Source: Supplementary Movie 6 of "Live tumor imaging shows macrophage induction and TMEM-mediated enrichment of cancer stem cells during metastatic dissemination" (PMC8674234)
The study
The authors use intravital multiphoton microscopy through a mammary imaging window in living, anaesthetised mice carrying orthotopic MDA-MB-231 human breast tumors, to follow the behaviour of cancer stem cells and of other tumor cells.

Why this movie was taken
It is part of the description of how individual stem-like cells behave in the primary tumor; the cell here lies away from blood vessels. All tumor cells express tdTomato (red, volume marker). The SORE6>GFP sensor (green, destabilised GFP) reports Sox2/Oct4-type transcription factor activity; a cell with both signals looks yellow and is called SORE6+. Left: colour image. Right: the same field after what appears to be the edge filter described for the matching supplementary figure, with outlines in white. The printed clock (h:min:s) runs from 00:00:00 to 02:48:00 over 49 frames, about 3.5 min apart if evenly spaced. No scale bar is visible in the frames supplied; the exact mouse host strain is not stated for this movie.

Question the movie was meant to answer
What do the shape, outline and position of a SORE6+ cell away from blood vessels do over time?

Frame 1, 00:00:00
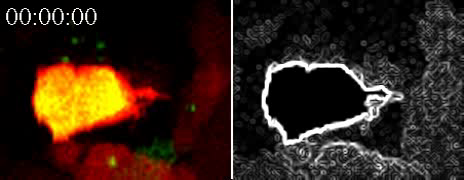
This SORE6+ tumor cell is keeping its stem-like transcription programme active while extending a forked protrusion from one end. Destabilised GFP is degraded quickly, so the strong sensor signal throughout its body reports recent Sox2/Oct4-type activity rather than a remnant of an earlier state. The neighbouring tumor cells carry dimmer tdTomato and mostly lack sensor signal, as expected if stem-like cells are a minority; the sparse GFP specks and the faint patch nearby cannot be assigned to a cell type.

The cell is polarised: a broad body tapers into thin processes that reach into the dark gap toward neighbouring tissue, and a blunt corner lies close to the tumor cells beneath. The gap probably contains unlabelled matrix or stromal cells. tdTomato fills the processes more visibly than GFP, perhaps because so little cytoplasm fits inside them. A notch in the opposite margin could be a membrane fold or the junction of two lobes.

In migrating cells generally, actin polymerisation pushes protrusions out, adhesions anchor them, and myosin contraction pulls the body along; invadopodia instead degrade matrix locally. One frame cannot distinguish these. The movie tests whether, away from vessels, the protrusions persist, turn over or lead to translocation.

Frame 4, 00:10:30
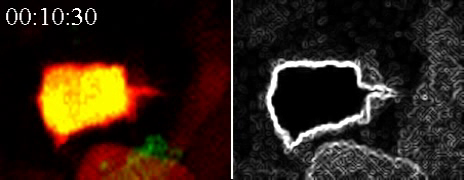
The SORE6+ cell is remodelling its edge without migrating: its forked process has become a single narrow spike, whose tip still reaches about as far into the gap. The lower branch probably retracted or merged into the spike, as actin-based protrusions can within minutes. Beside the spike's base, the sloping shoulder has filled out into a squarer front, while the rear edge sits only slightly inward and loses a small bump seen there at 00:03:30. Cytoplasm may therefore be redistributing toward the spike end, perhaps by cortical contraction.

The corner facing the tumor cells below sharpened into a short point by 00:07:00 and keeps it, suggesting a second local protrusion or tension on an attachment. The notch in the opposite margin becomes shallower, but a faint dip and a patch of weaker sensor signal remain at the same site, so a junction between lobes or a thinner region stays as plausible as a membrane fold.

The sensor remains strong, so the stem-like programme persists through this reshaping. The neighbour below and the unassigned GFP patch also look sharper, so a small focal shift may contribute to the outline changes.

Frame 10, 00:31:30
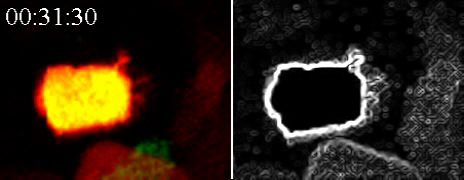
The SORE6+ cell is replacing its dominant spike with several short-lived fine processes while its body stays in place. The spike is already shorter and blunter at 00:14:00, when a new process emerges from the adjacent front corner. By 00:17:30 a fringe of faint tdTomato-filled processes occupies the spike's former site. These vary from frame to frame, with one reaching farther at 00:21:00, whereas the corner process persists and ends short and knobbed.

This pattern suggests local cycles of actin assembly and retraction, with the front probing its surroundings without gaining the traction needed to pull the body forward. Processes tilting through the focal plane could explain some of the flicker.

Probing is strongest at this end but not confined to it. The corner facing the tumor cells below extends a thin strand at 00:14:00, then blunts, so any attachment there was probably weak or brief. A tdTomato dot lies just beyond a rear corner at 00:21:00, probably the tip of a process too thin to follow, and small points stand on the side away from the tumor cells below at 00:28:00. The front's filling out has not become forward movement: the body is now a compact block. Sensor signal stays strong throughout.

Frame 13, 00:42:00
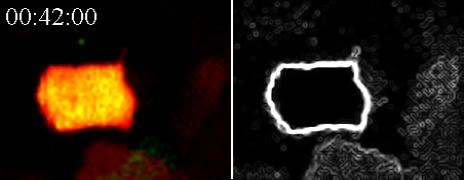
The SORE6+ cell switches from probing with fine processes to pushing out a broad lobe at the same end, still without translocating. By 00:35:00 a blunt bulge, richer in tdTomato than in sensor signal, as expected of a thin protrusion, occupies the middle of the front where the fringe was. It then spreads sideways: the front corner nearest the tumor cells below sharpens at 00:38:30 and squares off by 00:42:00. The lobe could be a lamellipodium-like actin sheet that absorbed the fine processes, or a pressure-driven bleb; its persistence over several frames slightly favours the former or a stabilised bleb.

The corner process loses its knobbed end and thins to a faint filament, while the corner at its base holds, possibly anchored. The rear edge barely moves, so the cell spreads locally rather than advancing.

GFP looks weaker at 00:42:00, but the neighbours dim too, so focus or detection, not loss of stem-like activity, is the likelier cause.

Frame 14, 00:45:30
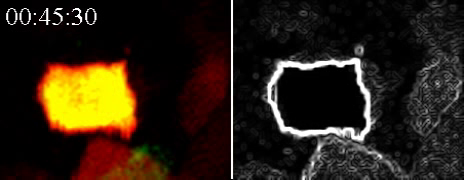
The SORE6+ cell now pushes its front corner toward the tumor cells below while the rest of its body holds position. A short, blunt extension at this corner is richer in tdTomato than in sensor signal, as in the earlier thin protrusions, and nearly closes the gap to the neighbour. Local actin assembly probably drives it, perhaps by extending the lobe sideways. Whether the membranes touch is unclear: the neighbour also looks brighter and its margin nearer, so focus or slight tissue motion may exaggerate the approach and the ragged underside.

At the opposite front corner, the faint filament no longer visibly connects to the cell, leaving a small tdTomato dot beyond a still-sharp corner. The process may have thinned below detection, tilted out of focus or shed its tip; one frame cannot separate these.

Sensor signal rebounds within 3.5 min as the neighbours brighten, supporting the view that the earlier dimming was optical and the stem-like programme never lapsed.

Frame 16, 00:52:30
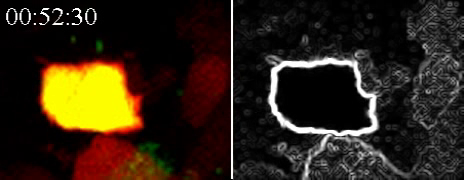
The SORE6+ cell redirects its corner protrusion: the short extension that had pointed at the tumor cells below fans outward by 00:49:00, then becomes a squared lobe reaching forward into the gap by 00:52:30. The front margin above draws back slightly, leaving a step, so protrusion is now concentrated at one corner. Local actin assembly with contraction or retraction alongside would produce this. Sensor signal reaches farther into the lobe's base, suggesting that it is thickening with cytoplasm, although brighter GFP overall could exaggerate this.

At the opposite front corner, a faint filament is visible again at 00:49:00, making tip shedding less likely; the corner then blunts. A faint process also appears at a rear corner in the last frame, so probing may not be confined to the front.

The rear's lower corner rounds off, but the rear edge hardly advances: the cell is still reshaping in place. The underside lies very close to the neighbour, without resolved contact.

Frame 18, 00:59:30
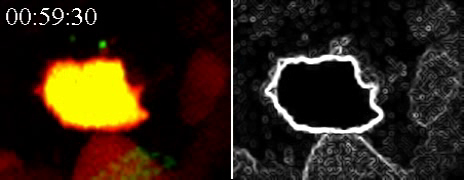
The SORE6+ cell splits its front lobe into two points and begins protruding from its rear as well, so it is stretching in opposite directions rather than moving. By 00:56:00 the lobe's leading margin has hollowed between two tips. By 00:59:30 the tip nearer the tumor cells below reaches farther into the gap, while the other remains a short spike. Actin assembly has probably become concentrated at the two tips, with the membrane between them lagging or retracting. Sensor signal extends toward the longer tip's base, consistent with cytoplasm filling it.

At the rear, the faint corner process is gone by 00:56:00, and a short tdTomato-rich point projects from mid-edge at 00:59:30 as the adjacent corner slopes back. It could be new probing or a tethered remnant of a retracting edge; one frame cannot tell.

GFP turns dim and mottled at 00:56:00, then recovers along with the neighbours, again indicating an optical dip rather than lost stem-like activity.

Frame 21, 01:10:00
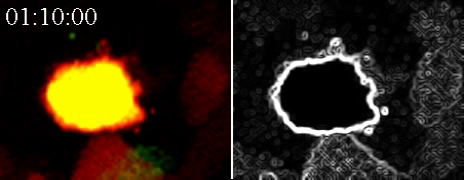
The SORE6+ cell now pulls its protrusions back and rounds up, ending the two-ended stretch. The rear point is gone by 01:03:00, leaving a smooth curve, so it was either a brief probe or a tether that let go. At the front, the longer tip first narrows into a sharp tdTomato-rich spike, becomes ragged and knobbed at 01:06:30, then shortens to a blunt corner by 01:10:00, while the second spike breaks into small irregular bumps. Cortical contraction and actin disassembly probably outpace new assembly here.

Two small tdTomato dots remain just beyond the retracting corner. They could be shed membrane fragments, or the tips of retraction fibres too thin to detect or tilted out of focus.

The side away from the tumor cells below behaves differently: a thin process visible there at 01:03:00 thickens and is joined by a second knob at 01:06:30, and the process still stands out, dimmer but no shorter, at 01:10:00. Probing therefore continues away from the front while the front retracts. The sensor stays strong, and the cell body has barely moved, so none of these protrusions has produced sustained traction.

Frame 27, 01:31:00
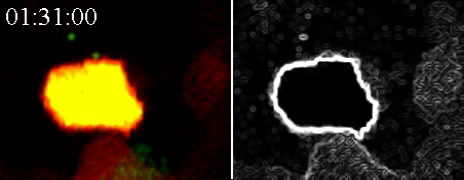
The SORE6+ cell trades its ragged, spiky edge for a smooth, blunt lobe, so the earlier rounding was a brief pause rather than the end of its reshaping. The front is still bristly at 01:13:30. By 01:17:00 the spikes and detached tdTomato dots are gone, and the corner toward the tumor cells below is a full lobe with sensor signal almost to its edge. Cytoplasm has probably flowed into it, perhaps driven by cortical contraction. A small focal shift or tissue movement could exaggerate this abrupt step, since the neighbour's outline changes too.

The lobe then persists, while the front above it slopes back. The rear draws to a point at 01:17:00 and blunts again by 01:31:00, suggesting temporary tension or anchorage there. Probing continues at low level: a short process appears on the far side at 01:24:00, and a small point grows toward the neighbour from 01:27:30, without resolved contact. The cell remains strongly sensor-positive and has not translocated.

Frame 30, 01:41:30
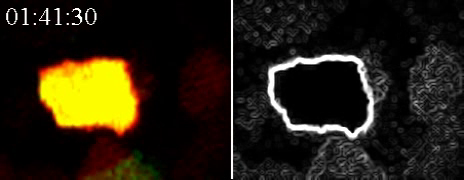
The SORE6+ cell evens out its front, turning from a lobed shape into a compact block while staying in place. At 01:34:30 the lobe briefly regains a ragged, tdTomato-rich fringe and a sharp recess opens above it. By 01:38:00 the fringe has gone, and by 01:41:30 the recess has filled to a nearly straight margin. The lobe probably stopped extending as the membrane above advanced again. A faint tdTomato haze has lain beyond this margin since about 00:49:00 and brightens at 01:34:30; it may be thin processes or a sheet leading the advance, or parts of the cell out of focus.

The rounded rear becomes flatter by 01:38:00, with an angular corner away from the tumor cells below, perhaps where cortical tension meets an anchorage. The rear ends a few percent of the cell's length farther back, but the lobe and the near edge of the opposite neighbour shift by a similar amount, so tissue drift explains this at least as well as migration.

The small point toward the cell below broadens and persists without resolved contact, making it longer-lived than most earlier probes. That neighbour dims and the gap beneath the SORE6+ cell starts to reopen, while the opposite neighbour keeps its brightness, so the cell below is probably moving or tilting out of the imaged plane. The sensor stays strong.

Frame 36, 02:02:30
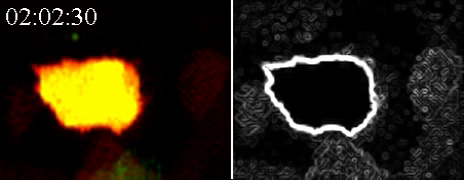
The SORE6+ cell rounds out its front while drawing a rear corner into a point, so it stretches slightly at both ends instead of travelling. The earlier evening-out of the front was not yet stable: a step reopens above the lobe at 01:45:00, fills by 01:48:30, and the front is smoothly convex by 01:52:00. Actin assembly with cytoplasm flowing in behind probably filled it. Fine processes still flicker from mid-front, and a tdTomato dot just beyond it at 01:59:00 is gone by 02:02:30, again suggesting a brief, thin process.

At the rear, the corner away from the tumor cells below grows a small tdTomato-rich spike from 01:48:30 that persists to 02:02:30, while the margin beneath it becomes more oblique. This could be a lasting probe or a tether held as the adjacent edge contracts; no rear detachment follows. Another dim tumor cell emerges behind this oblique margin, faintly at 01:48:30 and clearly by 02:02:30. It may have moved in, and could be crowding the rear, or the imaged plane may have shifted.

The point toward the cell below swells, then narrows, but remains, without resolved contact. That neighbour keeps fading. Sensor signal stays strong.

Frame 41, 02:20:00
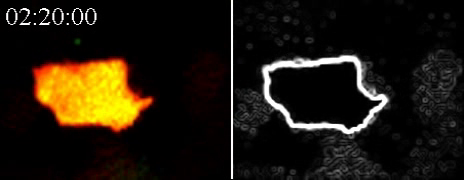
The SORE6+ cell concentrates its front into one forward-pointing spike while the membrane above draws back, again reshaping without travelling. A small point breaks the smooth front at 02:06:00 and becomes a hooked projection by 02:09:30. It then holds nearly the same reach through 02:20:00, so fast growth gives way to a plateau. Its tip is tdTomato-rich, while sensor signal fills its broad base. Actin assembly probably drove the extension, and an adhesion or bundled actin may now stabilise it; retraction of the adjacent margin also makes it stand out, leaving a deepening recess below a squared front corner.

At the rear, the fine spike blunts and its corner fills out by 02:20:00, without the rear edge advancing. That favours a probe absorbed into a broader protrusion over a tether holding back a moving cell. The point toward the cell below becomes blunter.

Sensor signal weakens from 02:16:30, but the neighbours and GFP patch dim too, so lost stem-like activity cannot be inferred.

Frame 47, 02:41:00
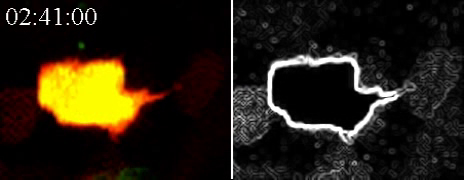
The SORE6+ cell extends its forward spike into a long, thin process that reaches across the gap toward the tumor cell opposite, while its body stays in place. Most of the lengthening appears by 02:23:30. The tip then creeps a little farther until about 02:34:00 and holds, small and knobbed, overlapping the neighbour's margin in this view; contact is not resolved. The filament is mostly tdTomato, as expected of a thin process. Bundled actin probably supports it, and an adhesion near the tip could explain why it outlasts the earlier fine processes at the front, although the first corner process, the rear spike and the point on the underside each lasted about as long or longer. Sharper focus may exaggerate the first jump. By 02:41:00 the base has broadened into a cone, probably as cytoplasm or new actin fills in behind.

From 02:34:00 the cell also regrows a small point on its underside, distinct by 02:41:00, even though the tumor cell it once faced has almost faded from the plane. The rear corner rounds off, with no matching forward shift of the body, so the long process is not yet producing traction. The tumor cell behind the rear grows brighter and comes to lie very near it, which may reflect its own movement or a changing plane.

Sensor signal recovers within 3.5 min at 02:23:30, as the opposite and rear neighbours brighten, favouring an optical cause for the earlier weakening and continued stem-like activity.

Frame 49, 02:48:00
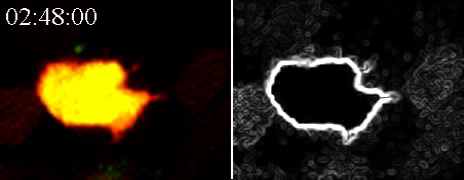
The SORE6+ cell gives up the far end of its long process while filling in its base, so this reach also ends without pulling the body forward. At 02:44:30 the filament still approaches the opposite tumor cell, but its connection to the distal tip is fainter; by 02:48:00 only a short, tdTomato-rich stub remains beyond a cone now filled with sensor signal almost to its point. Distal actin probably disassembled or an adhesion failed while cytoplasm moved into the base, although the neighbour also dims, so a focal shift could hide the thinnest part.

A small tdTomato-filled process appears beside the recessed front corner at 02:48:00, and the point on the underside persists although the neighbour it once faced is barely visible. The rear becomes smoothly rounded without advancing, close to the tumor cell that has come into view behind it.

Over 2 h 48 min, this cell away from vessels has kept strong sensor signal and repeatedly protruded and retracted, farthest from its front but also from its rear, underside and far side. Its centre ends less than a tenth of a cell length from where it began, while the neighbours in view change around it. That fits local probing without sustained traction; the movie cannot show whether it degrades matrix.

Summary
A tumor cell migrates only when actin-driven protrusions gain adhesion and myosin contraction brings the rear forward. This SORE6+ cell showed the first step repeatedly, but not clear net translocation: its centre ended less than a tenth of a cell length from the start. Its forked process (00:00:00) became one spike by 00:10:30, then a fringe of fine processes, and a broad lobe by 00:42:00. It briefly stretched at both ends at 00:59:30, then rounded by 01:10:00. A fuller lobe followed at 01:17:00, and the front became smoothly convex while a rear corner sharpened by 02:02:30. A spike appeared from 02:06:00, reached toward the opposite tumor cell between 02:23:30 and 02:41:00, and shortened by 02:48:00 as its base filled. Meanwhile the neighbour below faded from view and another tumor cell appeared behind the rear, through tissue rearrangement or a shifting plane.

Local actin turnover, contraction and cytoplasmic flow probably drove the shape changes; none was imaged directly. Sensor signal remained strong. Because the sensor GFP is destabilised, this indicates continuing Sox2/Oct4-type activity; its dips, shared with neighbours and reversed within minutes, were probably optical.

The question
The movie answers the question clearly for this one cell's outline and position. Away from vessels, the cell changed shape continually, extending and withdrawing protrusions over minutes to tens of minutes. The longest came from one end, but short ones also arose from the rear, underside and far side. The frames at 00:00:00, 00:42:00, 01:10:00, 02:02:30 and 02:48:00 show this best: the outline differs each time, yet the body occupies nearly the same site.

The answer is only partial for the class of cells and for mechanism. Staying in place is not universal: another SORE6+ cell in the same study (Movie 1) shifts by most of its length in about 74 min. A SORE6- cell near a vessel (Movie 8) keeps a smooth outline, but it differs in both cell state and location, so distance from vessels cannot be credited. The authors read the protrusions as invadopodia. In earlier intravital work on MDA-MB-231 tumors, only slow-moving cells made such small protrusions, which carried cortactin and depended on MMPs and Tks5; almost all lay within 100 µm of a vessel (PMC4227649). No such marker was imaged here. Contact, adhesion and matrix degradation are unresolved, and focal shifts may hide thin processes.

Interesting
First, the cell retained a favoured protrusive side: its first and last spikes point to almost the same place in the same gap. This could reflect lasting internal polarity or a local matrix cue. The bias in reach is fairly certain; its cause is not. Imaging collagen by second harmonic generation with a Golgi or Rac reporter would help separate them.

Second, the cell alternated thin spikes with broad lobes, and cytoplasm filled the last spike's base while its tip withdrew. It may switch between bundled actin, sheet-like protrusion and contraction-driven swelling; some spikes may be invadopodia. The shape changes are clear, the mechanism uncertain. Tagged cortactin with an MMP-activated probe, LifeAct in faster volumetric imaging, and Arp2/3 or ROCK inhibition could test this.

Third, a long process held at the opposite tumor cell's margin from about 02:34:00 to 02:44:30. It might be exploratory, or a brief adhesive or signalling contact. Confidence in contact is low. Differently labelled neighbours, higher axial resolution and a calcium or adhesion reporter could test it.

